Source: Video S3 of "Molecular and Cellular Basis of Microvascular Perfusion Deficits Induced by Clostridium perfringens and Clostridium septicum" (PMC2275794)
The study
The authors use intravital microscopy of the exteriorized cremaster muscle of anaesthetised male BALB/c mice to examine the microcirculation while the muscle is superfused with filtered culture supernatants from wild-type or toxin-mutant Clostridium strains, diluted 1:1 in bicarbonate buffer.

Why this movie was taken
It shows a muscle after 60 min of superfusion with supernatant from C. perfringens JIR4444, a mutant lacking both α-toxin and perfringolysin O. Companion movies show culture medium alone and wild-type supernatant. Sodium fluorescein, a small dye, was injected intravenously shortly before filming; it appears white in this greyscale epifluorescence video and marks vessels that blood flow has reached. It is a single panel, 20X objective, and several areas of the same tissue are shown in turn, so the field of view changes. The printed clock runs from 03:53:21 to 03:53:30 (about 9 s; 225 frames), dated 19/09/05. No scale bar is visible in the frames supplied.

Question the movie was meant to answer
After 60 min of this supernatant, which vessels contain dye, how many small vessels are filled, and is material moving through them?

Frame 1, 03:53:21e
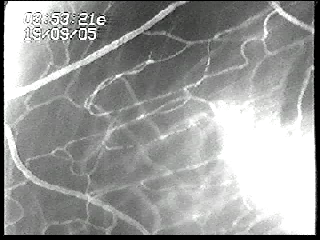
The cremaster is a thin sheet of skeletal muscle in which arterioles feed capillaries running largely along the muscle fibres, and venules collect the blood. Arteriolar smooth muscle sets how much blood enters each capillary group, and endothelium controls what leaks out. In other work, C. perfringens α-toxin, a phospholipase C, promotes intravascular platelet and leukocyte aggregation and reduces muscle blood flow, while perfringolysin O forms pores in cholesterol-containing membranes. This muscle has had 60 minutes of supernatant lacking both, so the test is whether its microcirculation stays open without them.

Blood has carried fluorescein into the network at every visible level: two wide, continuous vessels, their side branches, and many fine looping or parallel vessels, probably capillaries and small arterioles or venules. Since the dye was injected only shortly before filming, these routes must have been open recently. A single frame cannot show whether blood is moving now, or tell arteriole from venule. The uneven, beaded signal in some fine vessels may reflect red cells displacing dyed plasma, though small aggregates could look similar.

The saturated region hides any vessels there. It could be leaked or out-of-focus dye or uneven illumination; fluorescein is small enough to leave even healthy capillaries, so it is not evidence of toxin injury.

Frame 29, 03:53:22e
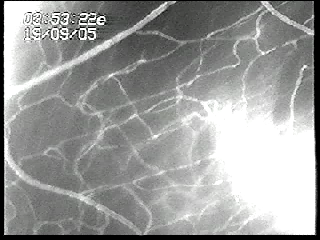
Blood is moving through the fine vessels here, not merely filling them. Dark gaps in the dye, as red cells displacing plasma would make, advance steadily in one direction along several of them: along the looped vessel and around its turn, and along a parallel fine vessel and a lower one toward the saturated region. They keep advancing while focus changes and the muscle drifts slightly as one piece, so focus and tissue movement cannot explain them.

The bed is three-dimensional, and more of it comes into view. The thin connector running from the looped vessel across the parallel fine vessels is now sharp, while the loop and upper large vessel have softened; they sharpen and blur in turn as the focal plane shifts with refocusing or perhaps breathing, so none has just filled. The first view therefore undercounted open small vessels. The cross-links probably give blood alternative routes between groups of muscle fibres.

Both large vessels remain continuously filled, with no visible break or lodged mass, but no moving pattern can be followed inside them.

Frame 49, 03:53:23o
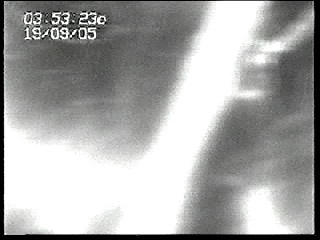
The muscle's circulation shows no real change here: the microscope has moved along the tissue to a new area, so the fine vessels have left view or smeared rather than emptied. They held dye until the move began, and the parallel streaks that followed are motion blur, not flowing blood.

The saturated region travels with the tissue and joins a broad, intensely fluorescent band, which weakens my earlier suggestion of uneven illumination; the source is in or on the preparation. The band is probably a large dye-filled vessel, perhaps one of the main vessels supplying or draining the muscle, with short bright side structures that could be branches. A tissue fold or pooled dye could look similar, because saturation and blur hide any wall or moving cells.

If it is a vessel, dyed blood has reached it. Neither flow nor a clot inside it can be judged yet, and the few small vessels visible cannot be counted as a loss of perfusion.

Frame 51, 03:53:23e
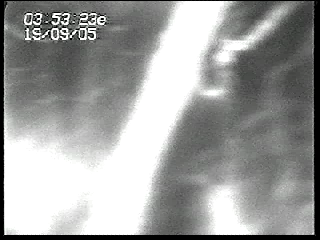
The circulation itself shows no change over these few video frames, under a tenth of a second. The tissue is still sliding past as one piece, but with less smear, so its anatomy reads better. The broad fluorescent band keeps near-parallel edges and an unbroken signal, which strengthens the reading that it is a large vessel that dyed blood has reached.

Beside it, one of the short bright structures resolves into the end of a longer, thinner dye-filled vessel that bends as it nears the band. The bright spot below it may be the same vessel turning in depth. A narrow darker gap separates both from the band, so a junction is not established. The lower short bar does seem to touch the band and could be a branch, though its length along the direction of travel is partly motion smear.

Faint fine lines on both sides are probably small dye-filled vessels out of focus. Saturation still hides any moving cells or clot in the large vessel.

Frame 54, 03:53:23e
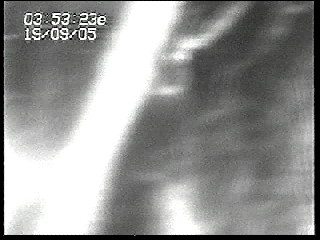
The large vessel and its neighbours show no physiological change here. The tissue is still sliding past as one piece, slightly faster, so the softening in the last frame is smear, not loss of dye.

The extra views make the side vessel's course clearer. A faint strip links the bright spot to the short bar below it, so the long thin vessel probably bends, dips out of focus and returns as the bar, which touches the large vessel. That would make it one curving, dye-filled branch rather than separate structures, although overlap at different depths could imitate a junction. I should also correct my caution about the bar: the spot beside it stays compact under the same motion, so most of the bar's length is probably real.

Dye on both sides of this probable connection fits an open route, but cannot show which way blood runs or whether it is moving. The intense patch on the far side of the dark gap remains unidentified; it could be another vessel or pooled dye.

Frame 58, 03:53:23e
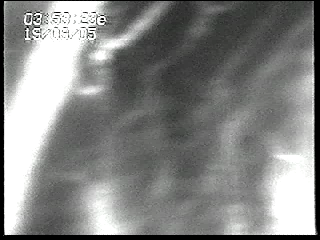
The circulation itself shows no visible change over these few frames. The tissue keeps sliding past as one piece, now a little more slowly, and the large vessel is leaving view with its dye signal unbroken. The side vessel travels with it at the same rate and keeps its spot, faint link and short bar, which still meets the large vessel's edge. This supports a single curving branch, though it cannot prove a junction. The bar shortens slightly as the motion slows, so some of its earlier length was smear.

The muscle coming into view carries several broad, faint, roughly parallel strips, probably dye-filled small vessels below or above focus, although fluorescence between muscle fibres could look similar. A second saturated region also appears, with a short, sharp bright line beside it. These may be another large vessel and a small neighbour, but pooled dye or a tissue fold remains possible.

The grey areas between vessels therefore cannot be read as unperfused, and the sliding still hides any blood movement.

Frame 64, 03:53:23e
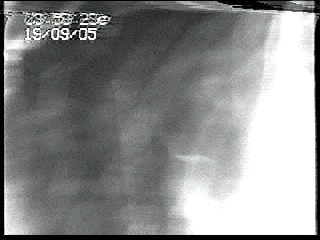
Blood has carried dye into fine vessels in this stretch of muscle too, although nothing shows the circulation itself changing. As the tissue kept sliding, some of the broad, faint strips briefly sharpened into narrow, bending lines, at least one apparently forked. This favours small dye-filled vessels lying out of focus over diffuse fluorescence between muscle fibres. They fade again in the current frame, which is smeared and torn by the recording, so this is not emptying.

The first large vessel has left view, still dye-filled, with its probable side branch following it. On the opposite side, the second saturated region now shows a long, fairly straight-edged band that converges with the intense patch beneath the short, bright line. This is probably another large vessel, and the patch may be a branch or neighbour meeting it, though overlap or pooled dye could look the same. Dye access is therefore supported in this area as well, but flow remains untestable while the tissue moves.

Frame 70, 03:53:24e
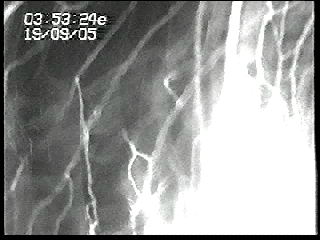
Blood has carried dye through a dense, branching network in this second area. The tissue has nearly stopped sliding and come into focus, so these vessels were already filled and are only now resolved. The faint strips prove to be long, continuous small vessels, confirming the earlier reading, with finer ones crossing or joining them, though overlap at different depths can imitate a junction.

The short bright line is a cross-link in a small vascular loop, not an isolated neighbour. The patch beneath is at least partly a cluster of fine vessels converging. The upper part of the wide band also separates into a straight, thick vessel and a neighbouring mesh of branches with darker tissue between them, so not all of that glare was one vessel or pooled dye. The saturated part below remains unreadable.

The short hooked vessel near the centre probably leaves focus rather than ending at a plug. Perfusion has recently reached many small vessels here; one sharp view cannot show whether blood is moving.

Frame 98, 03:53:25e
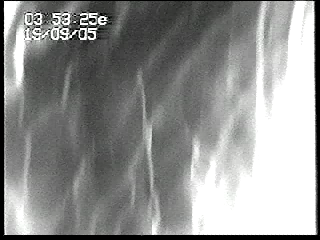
Blood is flowing briskly through this capillary-scale network. Along the long thin central vessel, dark gaps in the dye advance from its sharp bend toward the edge of the glare, fast enough to cover the limb between the bend and the crossing vessel in about a fifth of a second. Slower one-way movement continues in the limb beyond the crossing, and a fine vessel beside the small loop shows it less clearly. The gaps outrun the slow drift of the muscle, so they are moving blood.

As the tissue drifts, the central vessel can be followed through a tiny loop into a small bright tangle at the edge of the glare. The neighbouring fine vessels also stay filled as far as that edge. They probably join larger vessels there, though saturation hides the junctions. The glare borders the darker muscle with a scalloped outline, so pooled or leaked dye, or brightly stained tissue, is at least as likely as one large vessel below the straight vessel.

The larger bright spots stay fixed to their vessels, probably as bends or crossings, and flow continues past them in the central vessel. The hooked vessel's end remains unresolved. In the current frame the tissue slides back quickly, so the faded network reflects smear, not emptying.

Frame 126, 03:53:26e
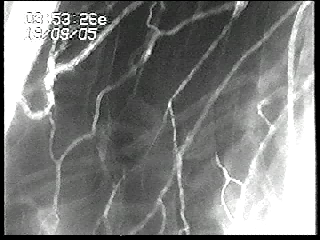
Blood flow through one capillary has nearly stalled while its neighbours keep moving. When the tissue first settled, gaps in the dye still ran quickly along the central vessel, but after a brief blur they only creep through the stretch above the crossing, roughly tenfold slower. The limb beyond the crossing keeps flowing at a little over half its former rate, so the vessel joining there is probably feeding it. A red-cell train or leukocyte held up out of view, or a change in pressure between the linked routes, could cause this. Unevenly perfused capillaries also occur in resting healthy muscle (about 13% lacked continuous red-cell flow in rat spinotrapezius, PMC8087980).

Elsewhere the direction is clear. Blood comes along a fine vessel to the Y-junction and divides, one part continuing through the muscle and the other running to the side trunk. Gaps in the trunk's upper branch also move slowly toward the trunk, while those in the curved loop move on to the large vessel. The side trunk is therefore probably a small collecting venule.

At best focus, a very fine thread joins the central vessel to a short segment that seemed to end blindly, which favours focus over a plug there. Sharp vessel margins argue against heavy dye leakage in the darker muscle.

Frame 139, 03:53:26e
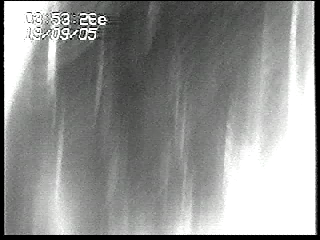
Flow in the stretch of the central capillary above the crossing has now stopped. Its dark gaps crept on for a few video frames and have since held their places for about a quarter of a second, with the dye still between them. Beyond the crossing the same vessel carries moving gaps at an unchanged rate, supporting the idea that the joining vessel supplies it. The halt is local: blood still reaches the Y-junction and divides there, the fine vessel still delivers to the side trunk, and gaps still move along the trunk's upper branch toward it and out through the loop.

This shows why filling and flow must be judged separately. The stalled segment keeps its calibre and its dye, and would pass as perfused in any single view. A cell lodged out of sight, or balanced pressures at its two ends, could hold it; no plug is visible, and the movie does not show whether it restarts.

No vessel emptied, narrowed or newly filled. The trunk's bright knots hold their places while blood keeps moving into its branch and out through its loop, so they do not block it completely. The abrupt final change is the tissue sliding rapidly, drawing vessels into parallel streaks; it is neither blood motion nor lost perfusion.

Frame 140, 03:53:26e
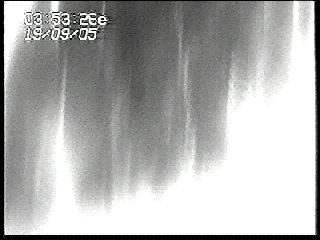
The circulation shows no visible change. The muscle is still sliding past as one piece, with the fine vessels and the margin of the saturated region shifting together, so the spreading brightness is stained tissue entering view, not dye leaking out or vessels filling at this moment.

The slide does show where the small vessels lead. The central pair can be followed to the edge of the saturated region, and a thin vessel on the far side of the darker muscle runs into a widening, intensely fluorescent wedge. These fine vessels probably join a larger feeding or draining vessel there, although motion smear exaggerates the taper and saturation hides any junction.

The region now extends across most of the muscle's width with an irregular margin. This further favours pooled or leaked dye, or heavily stained tissue, over a single vessel, but a large vessel could lie within it. Flow cannot be judged during the slide.

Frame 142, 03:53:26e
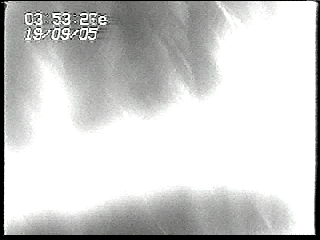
The second saturated region is bounded on both sides, so it is probably a major dye-filled vessel, or a pair running together, that feeds or drains this stretch of muscle. As the tissue keeps sliding, more slowly now, darker muscle appears on the far side, leaving a broad band. I should correct my recent lean towards pooled or leaked dye: the wedge and the central fine vessels meet the near margin at tapering notches, as branches joining a trunk would, and glare could explain much of the scalloping. Pooled dye between muscle lobes is still possible, especially where the saturation broadens to one side and where the far margin is itself gently scalloped, and glare also exaggerates the band's width.

The far-side muscle contains at least one thin bright line and several faint strips, probably small vessels that dyed blood has reached as well. The circulation itself shows no change that could be told from the slide; saturation hides any clot or moving cells inside the band, so flow within it remains untested.

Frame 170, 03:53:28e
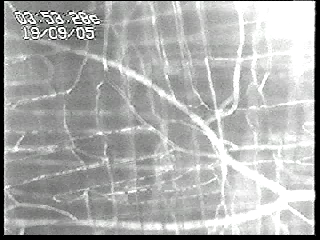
Dyed blood fills the richest network so far, with two sets of fine vessels crossing nearly at right angles at different depths. As the tissue slid on, one set came into view first. Refocusing then resolved the transverse set, so these vessels were revealed rather than newly filled. The cremaster has layers of differently oriented muscle fibres, and each capillary set probably follows its own layer, so many crossings may be overlaps, not junctions.

Between the two areas passed a saturated band with straight, parallel edges, a more convincing large vessel than the irregular glare before it. Fine vessels lay on both sides, joining it or passing above or below.

Here a diagonal vessel widens as side branches meet it, then joins a second wide vessel. It could be a collecting venule or a branching arteriole, since flow direction within it is unseen. No obvious plug interrupts either vessel. The transverse capillaries carry dashed dye, as red cells alternating with plasma would produce. In the last few video frames, as the tissue settles, a short bright segment passes from a fine vessel beside the diagonal vessel into the stem above its apex, probably a plasma-rich gap on the move, though refocusing makes so brief a sequence uncertain.

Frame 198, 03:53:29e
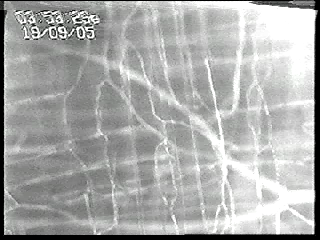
Blood is flowing through many capillaries here, in both layers. Bright plasma gaps and dark red-cell gaps advance steadily along at least a dozen fine vessels, each in a constant direction while focus shifts back and forth, so focus cannot be the cause. In the thin vessel beside the upper diagonal vessel, one bright segment takes about 0.8 seconds to travel from the vessel's bend to the diagonal vessel.

The movement also reveals the wiring. Blood runs quickly along the long fine vessel beside the diagonal vessel to an apex, where it divides. Part continues along a stem that passes the diagonal vessel without a change in the movement, so the stem probably crosses it at another depth. The rest turns down the hooked vessel at about half the speed, then reaches a transverse capillary, where it spreads both ways more slowly still, and into a further branch. The two layers are therefore truly linked at some crossings. Slowing at successive divisions fits flow being shared among more channels, and gives time for exchange.

The rest of the network stayed filled, and the transverse vessels now look blurred, not emptied. No vessel visibly stopped or plugged in this interval, but flow in the wide vessels remains unresolved.

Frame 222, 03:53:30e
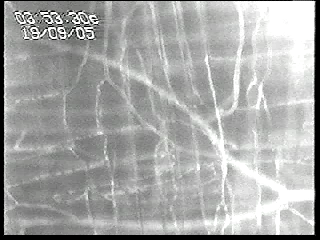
Flow continues through both capillary layers, with unchanged directions and much the same speeds as a second before. A second bright plasma gap follows the first along the thin vessel to the upper diagonal vessel. In the transverse capillaries the dashes travel steadily, in opposite directions on the two sides of the point where the hooked vessel feeds in, as red cells alternating with dyed plasma would. As focus moved into the transverse layer and partly back, one set sharpened while the other faded, so neither set filled or emptied.

The split pair shows a large plasma gap dividing. It reached the lower junction, entered both limbs, which then looked like a bright closed hairpin, and climbed them toward their upper meeting point. The changing shape is mainly moving plasma, not changing anatomy, and it shows that both limbs are open and run in the same direction. Speeds differ more than tenfold between capillaries, so flow is uneven although widespread.

The wide vessels keep their calibre and continuous dye, but nothing can be followed inside them. Perfusion with moving blood is therefore widespread after 60 minutes without either toxin, but this movie cannot show which toxin's absence matters, or that flow is normal.

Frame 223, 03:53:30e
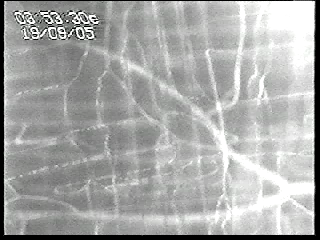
Both capillary layers remain filled and blood keeps moving in the transverse one. The muscle has shifted as one piece while focus returned to the transverse set, so the other set has faded without emptying. Allowing for that shift, the closely spaced dashes in the transverse capillaries have stepped on in the same directions as before, and at similar rates.

The sharper focus suggests further links between the layers. The thin vessel that joins the diagonal vessel near the main convergence now appears to turn sharply at its far end into a faint transverse vessel. Further along the muscle, another fine vessel bends where it meets a transverse branch. These add to the links already shown by moving plasma, but here no gap is seen rounding the turn of the first vessel, and a faint line continuing beyond it still allows for overlap.

The lower wide vessel stays continuously filled to the convergence, and a smooth curved side branch appears to join it. Saturated dye in these wider vessels still hides any moving cells.

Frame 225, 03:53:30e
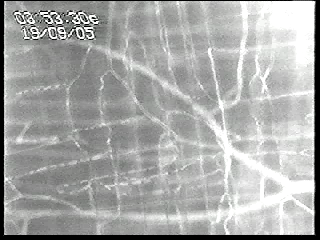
Blood is still moving in both capillary layers as the movie ends. Even over these last video frames, under a tenth of a second, the dashes in several transverse capillaries step on in their established directions, and the fine branch fed by the hooked vessel continues to carry its gaps away from the junction.

This last refocus again shows the hooked vessel and the long fine vessel beside the diagonal vessel meeting at a common apex, with their stem continuing to the far side of the diagonal vessel, which fits the stem crossing at another depth rather than joining. The long branch appears to lead into a fainter connector toward the main convergence, giving blood another route through the muscle, although no moving gap could be followed along that connector.

The split pair now looks like a narrow X because bright plasma has reached the point where the limbs meet, so they probably touch or join there.

The movie therefore ends with widespread filling and moving blood in many fine vessels and no obvious plug in this area, while flow in the wide vessels remains unresolved.

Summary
The cremaster's arterioles feed capillaries and its venules drain them, so intravenous fluorescein marks the routes that blood has entered, and gaps in the dye show blood moving. At 03:53:21–22, dye filled two wide vessels and a looping fine network, and gaps advanced steadily along several fine vessels. At 03:53:23 the tissue slid past a broad, saturated band, probably a large vessel with a side branch. At 03:53:24–26 a second area flowed briskly, blood dividing at a Y-junction and partly entering a side trunk, probably a venule draining to a large vessel. In one central capillary there, flow slowed about tenfold near 03:53:25 and stopped by 03:53:26, while the limb beyond the crossing kept moving. At 03:53:28–30 the third area held two capillary sets crossing nearly at right angles, with blood moving in both and passing between them. None visibly emptied, newly filled or changed calibre. Moving blood after 60 minutes fits the absence of α-toxin and perfringolysin O; in other work, crude clostridial toxin forms intravascular aggregates that reduce or stop local flow (PMC4448169), but this movie alone cannot show that cause.

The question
Largely answered. Dye is present in both wide and capillary-scale vessels in all three focused areas. Many small vessels are filled: dozens of segments in the last area, though overlapping layers, focus and saturation prevent an exact count, and unfilled vessels would be invisible. Material is moving through them: one-way gaps could be followed in several fine vessels of the first area and about a dozen or more segments in each of the other two, at speeds differing more than tenfold. One filled capillary stalled, so filling alone overstates flow. Flow in the wide vessels is unresolved, and saturation could hide a plug. In the companion movies, gaps also move in muscle given medium alone; after wild-type supernatant few vessels are filled, though at least one still carries moving gaps. Differences in brightness and area prevent a numerical comparison.

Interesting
1. The two capillary sets (03:53:28–30) are linked: gaps pass from a long fine vessel through the hooked vessel into a transverse capillary and spread both ways. I am confident of this route, but less sure how many other crossings are links. Such links could let blood bypass a local block; laser occlusion of single capillaries would test that.

2. One central capillary stalled by 03:53:26 while its neighbours flowed. I am confident of the slowing, but not its cause: ordinary variation, a lodged cell, balanced pressures, or the handling of the tissue. Longer filming at fixed position with labelled leukocytes and platelets, before and during superfusion with medium-only controls, would separate these.

3. The side trunk at 03:53:26 bears bright knots that stay in place while blood moves into its branch and out through its loop. They are probably bends or junctions; small adherent aggregates are less likely and, if present, do not block it completely. Confidence is moderate to low. Platelet and leukocyte labels would distinguish these.

